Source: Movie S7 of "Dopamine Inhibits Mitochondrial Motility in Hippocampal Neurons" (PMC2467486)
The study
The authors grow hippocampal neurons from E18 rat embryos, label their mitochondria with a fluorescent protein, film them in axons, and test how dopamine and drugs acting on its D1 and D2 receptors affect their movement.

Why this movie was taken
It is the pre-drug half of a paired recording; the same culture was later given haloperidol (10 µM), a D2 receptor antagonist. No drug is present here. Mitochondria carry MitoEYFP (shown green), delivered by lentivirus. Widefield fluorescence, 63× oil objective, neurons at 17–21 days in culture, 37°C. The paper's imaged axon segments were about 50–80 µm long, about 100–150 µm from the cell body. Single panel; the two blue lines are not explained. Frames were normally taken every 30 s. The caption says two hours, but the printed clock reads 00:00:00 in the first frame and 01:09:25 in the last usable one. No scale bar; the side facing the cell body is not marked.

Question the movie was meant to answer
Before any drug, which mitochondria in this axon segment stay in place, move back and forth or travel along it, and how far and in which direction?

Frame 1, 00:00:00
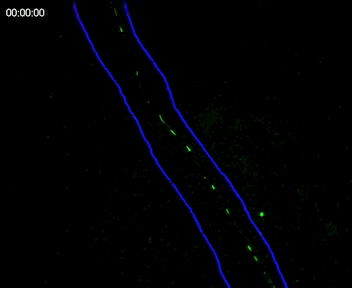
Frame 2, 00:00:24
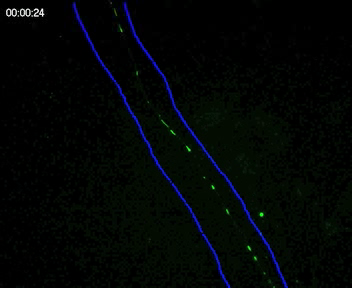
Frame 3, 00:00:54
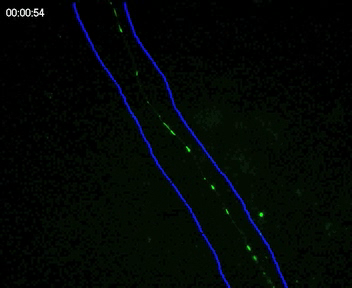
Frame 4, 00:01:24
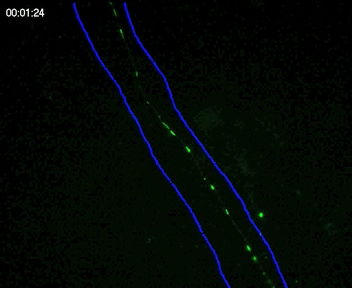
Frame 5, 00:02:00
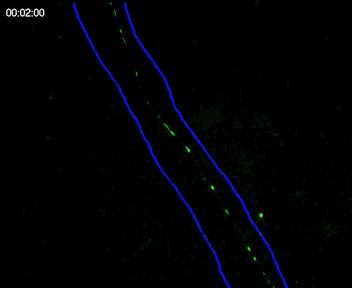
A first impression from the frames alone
A vacated docking spot is refilled by another mitochondrion, then slowly emptied again. Seen: at the start a faint mitochondrion sits a short distance above the bright member of the pair and leaves at about 00:04 (frame 9). The first mover stops beside the same partner at about 00:12 (frame 25). It settles close to the position the earlier occupant held. Its separation from the partner seems to grow slightly and mostly in one direction (frames 24, 28, 40, 76) before the obvious departure at about 00:57 (frames 115-140). The partner keeps its distance to the rod below it throughout, so drift does not explain this. Inference: the axon may have a fixed docking site there, such as a bouton, a branch point or an anchoring patch, that accepts successive mitochondria. Docking may also loosen gradually before release. Reversible docking is known; same-site refilling and creep before release are not explained by the background.

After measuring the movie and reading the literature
Axon parking spot refilled, without slow loosening
In one untreated nerve fibre, three mitochondria in turn rested at nearly the same spot within two hours, and the second eased into place after arriving rather than working loose before leaving; random stopping could give such repeats, so a fixed docking site is not shown.

The claim that needs proof is a fixed docking site, and the test came out against it. When the five slow trajectories in this 36 px gap (three in S7, two in S8) are shifted at random, stops are shared as widely in 55% of trials (approximate). A narrower S7-only test gives 3%, but was chosen after seeing the data. Loosening before release is mostly contradicted.

What is seen is this. A faint mitochondrion sits about 12 px above a bright stationary partner and leaves at about 4 min, moving down past it. At frames 15-19 a second appears at the lower rod, runs to within about 6 px of the partner, and backs away. It settles at 11.4-11.7 px, within about 1 px of the first occupant's position, although only 34 of its ~93 docked frames lie within 1.5 px of it.

The retreat slows with time. An exponential approach (time constant ~9 min) fits far better than a straight line, and frames 56-110 are flat within error. Other windows are less flat: 80-114 rises with p=0.02, and including frames up to 117 gives a significant slope. That late rise is only about 0.5 px, just before movement starts at 118-119. Distances between stationary neighbours vary by up to 1 px early but do not follow the creep, and simulated fits are unbiased. So it is mainly settling after arrival, in one event. Departure is stepwise.

The file stays usable to 01:59:25. A dim third object, which overlapped the second mitochondrion and could be its fragment, ends at the same spot from about frame 210. That makes 3 of 3 slow S7 occupants. S8 is the same axon after haloperidol: of two slow objects, one paused about 2 px away for some 5 min and one parked elsewhere. Clearly visible movers passed without stopping. One other axon (S11) showed one slow settling and one possible refill; S9 could not be tested.

The source-paper passages read, its Fig. 4 for this experiment and Fig. 6 do not describe this. The nearest opened paper, PMC13601522, shows entry, pause and exit at single terminals; PMC8260276 reports stopping between docked neighbours. What remains as new is one measured example. The best reading is ordinary stop-and-go transport; the causes of stopping, retreat and release are untested, and need presynaptic and syntaphilin markers.

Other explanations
1) Persistent preferred stop near s=201 (bouton, actin patch, anchoring stretch), about 0.25. For: 3 of 3 slow S7 occupants; M settles toward the first occupant's position. Against: chance test 0.55; S8 gives 0 of 2 clear stays; other pause points (184, 189) are shared too; at least two clearly visible movers (frames ~50-62, ~235-238) pass without stopping. Marker test cannot be run.
2) Gradual loosening before release, below 0.1. For: small late rise (80-114, p=0.02; 56-117). Against: creep slows, and 56-110 is flat within error; 1 release event only.
3) Drift, axon strain or fitting artefact, below 0.05 as the whole cause. For: neighbours vary by up to ~1 px early. Against: M moved ~4 px; P-R slope zero over 28-114; fit bias zero.
4) Elastic tether or push-back between M and P after contact: compatible with the best explanation; untested.
5) Dim third object is noise (about 0.05) or a fragment of M (not excluded). Against noise: followed for ~70 frames with empty control positions.

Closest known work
Nearest opened: PMC13601522 (in part). Mitochondria enter, pause in and leave individual presynaptic terminals in cultured neurons. Same: entry, pause, exit at one place. Differs: it has a synaptic marker and 15 min imaging; passages read do not describe successive occupants resting at the same point or sub-pixel settling.
PMC8260276 (in part): C. elegans axons; new mitochondria settle between docked ones, and it cites Miller and Sheetz 2004 for the same in cultures. Same: stopping between stationary neighbours.
PMC4865487 (in part): mouse hippocampal axons over 2 h; stops, reversals, fusion and fission.
Not opened (search listing only): PMC6579510, motion states; PMC4930613, syntaphilin/DISC1 anchoring.
Left as new: one example of three occupants at one spot with a measured settling curve after arrival.

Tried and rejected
Linear creep: rejected against exponential settling. Drift or fit bias as the cause: rejected. Proof of site reuse: not obtained (0.55 for S7+S8; 0.033 for S7 only, post hoc). Permanent fluorescence at the empty spot: none in S7 frames 9-19 or S8 90-120. S9 kymograph failed twice; first S11 trace failed and was redone. Not run: the shift test with a clean trace of the dim object; a systematic count of refills along whole axons; any marker test (impossible with these data).

